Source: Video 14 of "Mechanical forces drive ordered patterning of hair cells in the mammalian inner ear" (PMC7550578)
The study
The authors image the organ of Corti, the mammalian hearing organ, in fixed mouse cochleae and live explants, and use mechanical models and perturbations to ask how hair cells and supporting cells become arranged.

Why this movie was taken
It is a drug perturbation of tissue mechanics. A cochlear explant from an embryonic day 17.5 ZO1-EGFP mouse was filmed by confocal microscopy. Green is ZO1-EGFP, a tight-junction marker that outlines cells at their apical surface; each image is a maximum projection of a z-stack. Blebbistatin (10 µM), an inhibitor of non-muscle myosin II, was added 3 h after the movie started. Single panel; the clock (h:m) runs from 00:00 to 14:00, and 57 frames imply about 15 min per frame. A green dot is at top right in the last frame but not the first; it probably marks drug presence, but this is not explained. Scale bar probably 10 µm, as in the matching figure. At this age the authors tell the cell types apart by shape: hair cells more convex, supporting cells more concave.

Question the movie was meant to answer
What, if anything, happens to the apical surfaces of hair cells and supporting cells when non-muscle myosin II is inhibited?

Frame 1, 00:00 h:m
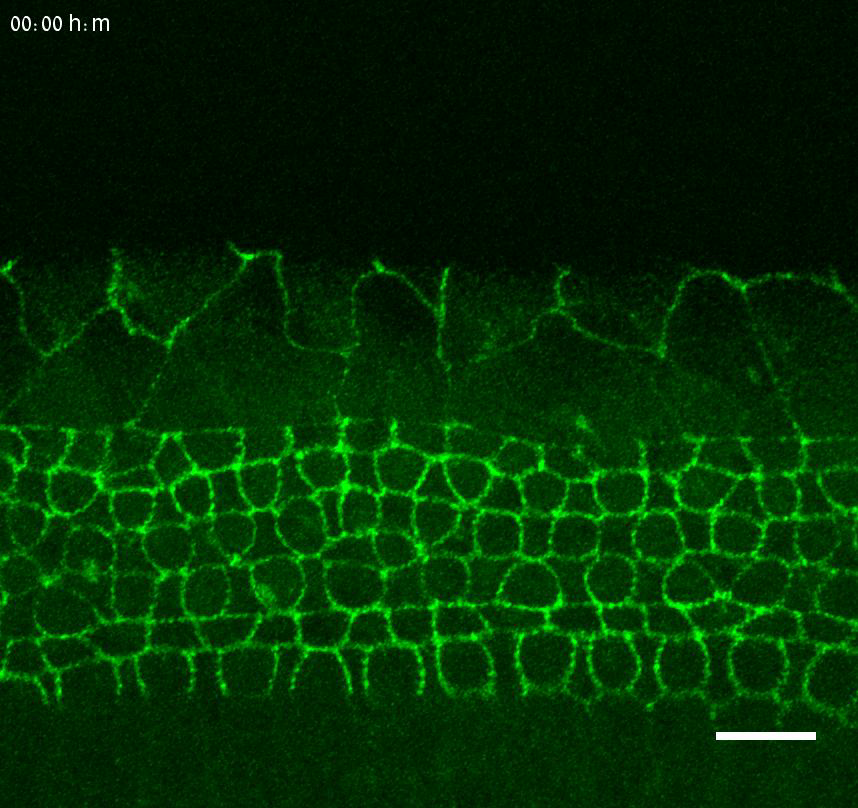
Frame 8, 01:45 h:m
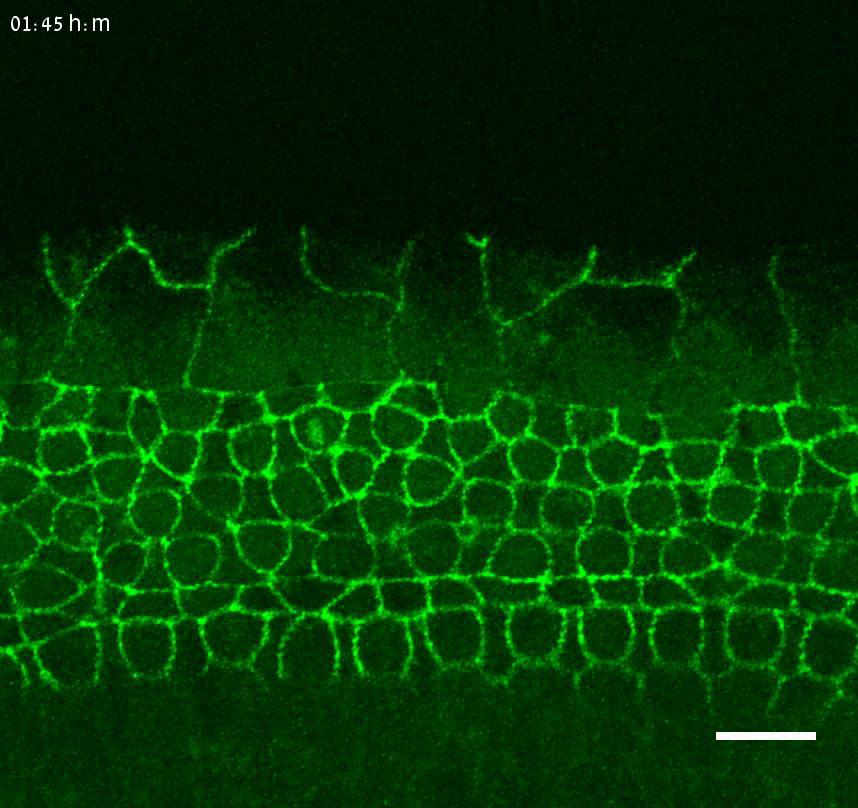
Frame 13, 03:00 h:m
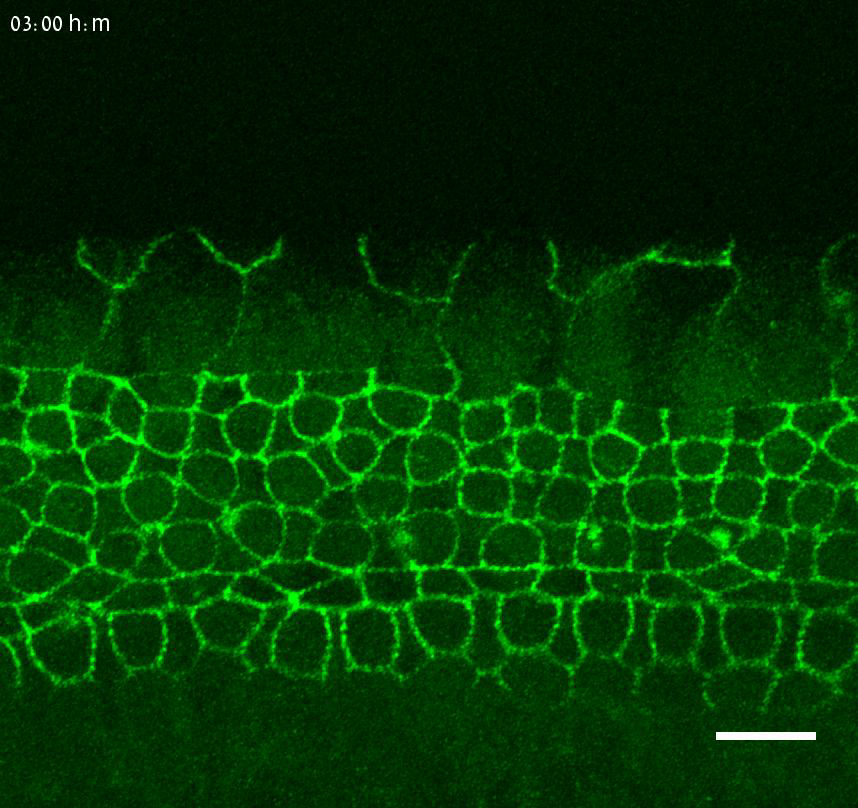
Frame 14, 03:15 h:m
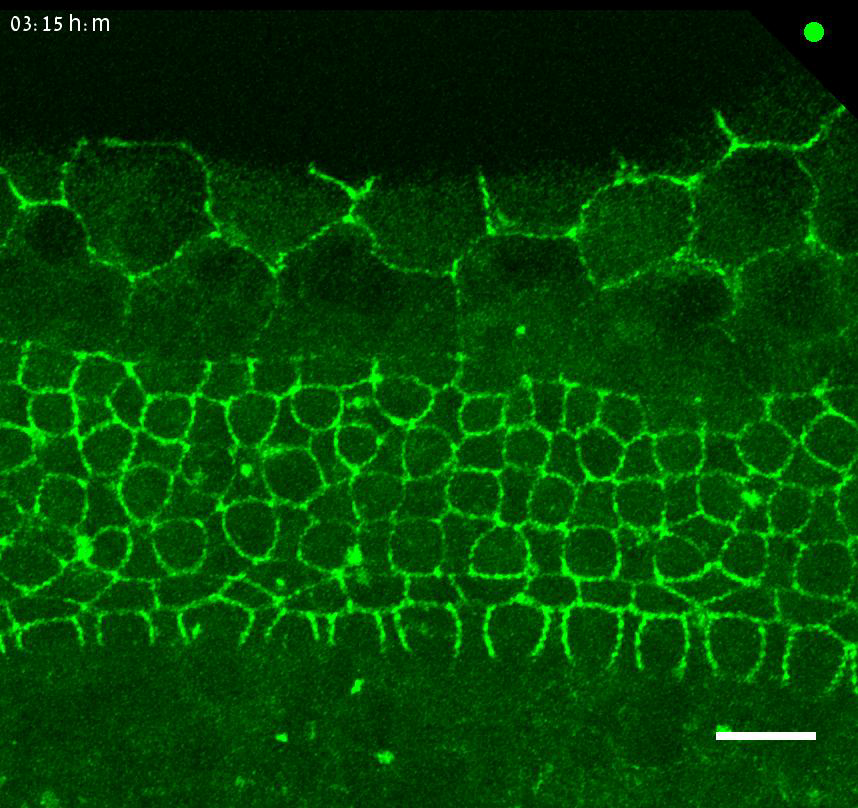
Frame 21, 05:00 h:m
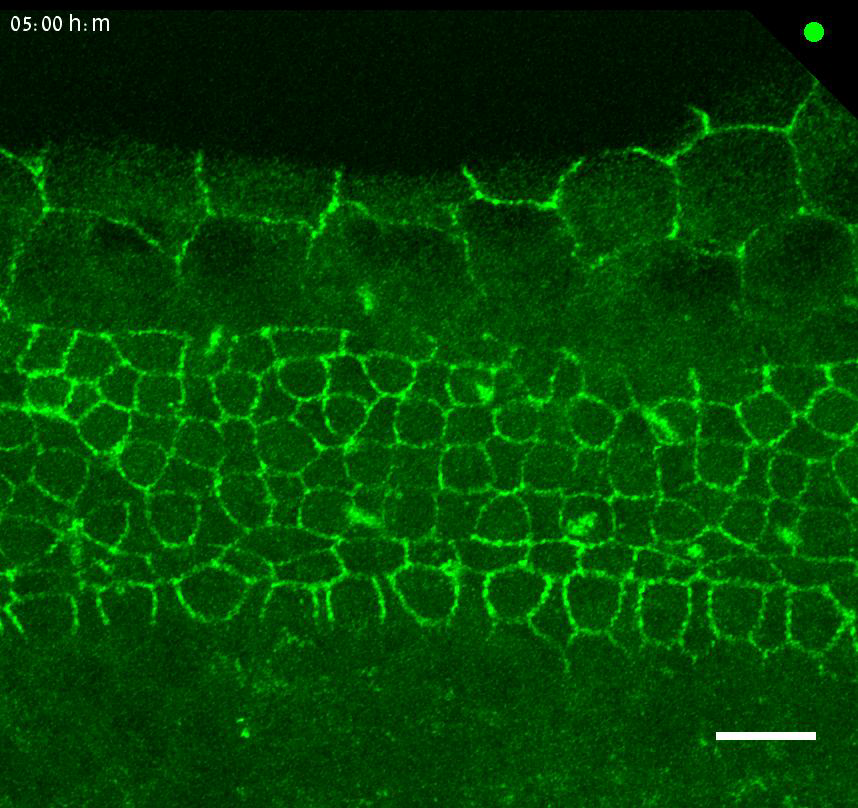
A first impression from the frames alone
Lateral cells shear along the sensory band, and the shear slows after blebbistatin. Seen: before drug, feet of lateral-cell junctions slip past third-row hair cells at about 3 µm per hour while inner hair cells hardly move along the organ. After drug the slip falls to about 2, then on average under 1 µm per hour, with a short spurt after 09:00. ZO1 stays largely continuous. Inference: the sealed epithelium contains a slip plane, and myosin II may drive part of the slip. Residual slip could be passive stress or incomplete inhibition. The shear could help align the outer rows, because it loads the rows nearest it.

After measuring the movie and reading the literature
Border cells slide less after myosin inhibitor
In one mouse inner-ear explant, the large cells beside the sensory strip slid along it at about 3 micrometres per hour, and three of three cell borders followed from two hours after a myosin-blocking drug slowed to under 1, though a border at one side kept moving and there is no matched untreated control.

The tests that would settle the cause (vehicle, washout, cutting the lateral tissue) cannot be run here: there is one drug movie. What follows is one treated explant set against one untreated, apparently unpaired explant.

Large cells lateral to the outer hair cells, almost certainly Hensen cells, slide along the edge of the sensory strip. I registered frames to the third hair-cell row and read where lateral junctions meet the border. Before drug, three feet advance at 1.5 to 4.3 µm/h, mean 3.1, while the rows of the strip stay within about 1 µm of one another over 3 h. Strip correlation gives 3.1 µm/h; an earlier, badly placed strip gave the wrong sign and was rejected.

The movie breaks when drug is added. For two hours sliding continues at about 2.6 µm/h. It then falls to 0.9, rises to 1.6 from 08:45 to 10:15, and ends near 0.1. Over 05:15 to 13:45, 3 of 3 feet followed throughout average 0.6, and correlation shows the same order. The slowing is not uniform: a fourth foot further right keeps about 1.1 µm/h, and a far-right junction seen only at its upper part about 1.9 until 09:45, no slower than the right-hand foot before drug.

In untreated Movie 2 the authors' dots show a Hensen cell gaining 29 µm in 9.75 h, slowing from 3.7 to 2.5 µm/h; three feet slow from 2.9 to 2.1. Short-lag correlation there shows no slowing. So some decline is ordinary, but that explant does not stall. At E15.5 lateral cells outrun nearby hair cells by only about 2.4 µm in 7 h.

Much is already in print. The source reports Hensen sliding (Fig. S3b, Movie 2), proposes it as the ordering shear, and for blebbistatin plots only cell-area ratios while citing earlier work on reduced hair-cell movement. What remains as new is the slowing of Hensen sliding in the drug movie.

Cause and mechanism are inferred. The two-hour delay, the spurt, the right-hand junctions, possible light damage, explant variability and tissue widening all weigh against a simple drug effect. Motion between hair-cell rows after drug is confounded by 3-6 degrees of rotation and 3-5 µm of stretch, so the claim that slip loads the outer rows is not supported. If the slowing repeats, blebbistatin would change shear as well as junction tension. The next step is to measure sliding in the authors' three treated and matched control explants.

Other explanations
1. Ordinary slowing or dissection relaxation. For: Movie 2 slows too, 2.9 to 2.7 to 2.1 µm/h by feet and 3.7 to 3.1 to 2.5 by dots. Against: about 30%, not about 80%; and 15-min correlation in Movie 2 shows no slowing at all (means 1.95, 2.3, 2.6), though 1-h lag does (3.6, 2.3, 2.3). Alone: about 25%, because explants vary.
2. Light damage or poor health (blebbistatin under blue light is known to be phototoxic: established knowledge, not tested here). For: ZO1 dims around 09:30-12:00 and round debris appears. Against: slip has fallen earlier, and outlines are bright again at 13:00-14:00. About 15%.
3. Geometry: widening, tilt, rotation, and the lateral band leaving the field. For: rotation 3-6 degrees, stretch 3-5 µm. Against: feet are read next to their neighbours; I estimate stretch changes rates by about 0.2-0.3 µm/h. About 5% as whole cause.
4. Tracking artefact. Against: eye-read feet and correlation agree in order, and the same methods find slip in Movie 2. Under 5%.
5. The first reader's idea that slip loads and aligns the outer rows: not supported by the row motions here.

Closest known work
PMC7550578 (source; the only paper opened): same sliding at E17.5 without drug, and blebbistatin cited as reducing hair-cell movement. What is left as new: the slowing of Hensen sliding under the drug, n = 1 movie. Refs 7 and 27 were not identified or opened and may lie closer.
PMC5703647 (search result only, not opened): myosin II-controlled junction fluctuations guide epithelial ordering; not sliding along a border.
PMC7935486 (search result only, not opened): ERK waves drive cell flow in the cochlear duct; duct scale.
PMC7025583 (search result only, not opened): blebbistatin and neomycin-induced death of cochlear hair cells.
Eight searches returned no report of Hensen sliding under myosin inhibition; papers outside the open collection were not searched.

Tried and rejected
Whole-strip tracking of the lateral band with free vertical drift: wrong sign before drug, rejected. Automatic border tracing and kymographs: the traced border jumps between rows; orientation only. Shear between hair-cell rows after drug: rotation and stretch confound it, not claimed. One-hour-lag correlation: few usable pairs late. Supplementary Movie 5 (MOESM7) and Movie 12 (MOESM14): no usable lateral border. Vehicle, washout and lateral-cut tests: no such movie in the set. The far-right junctions were read by eye only; no independent measurement of them was made.

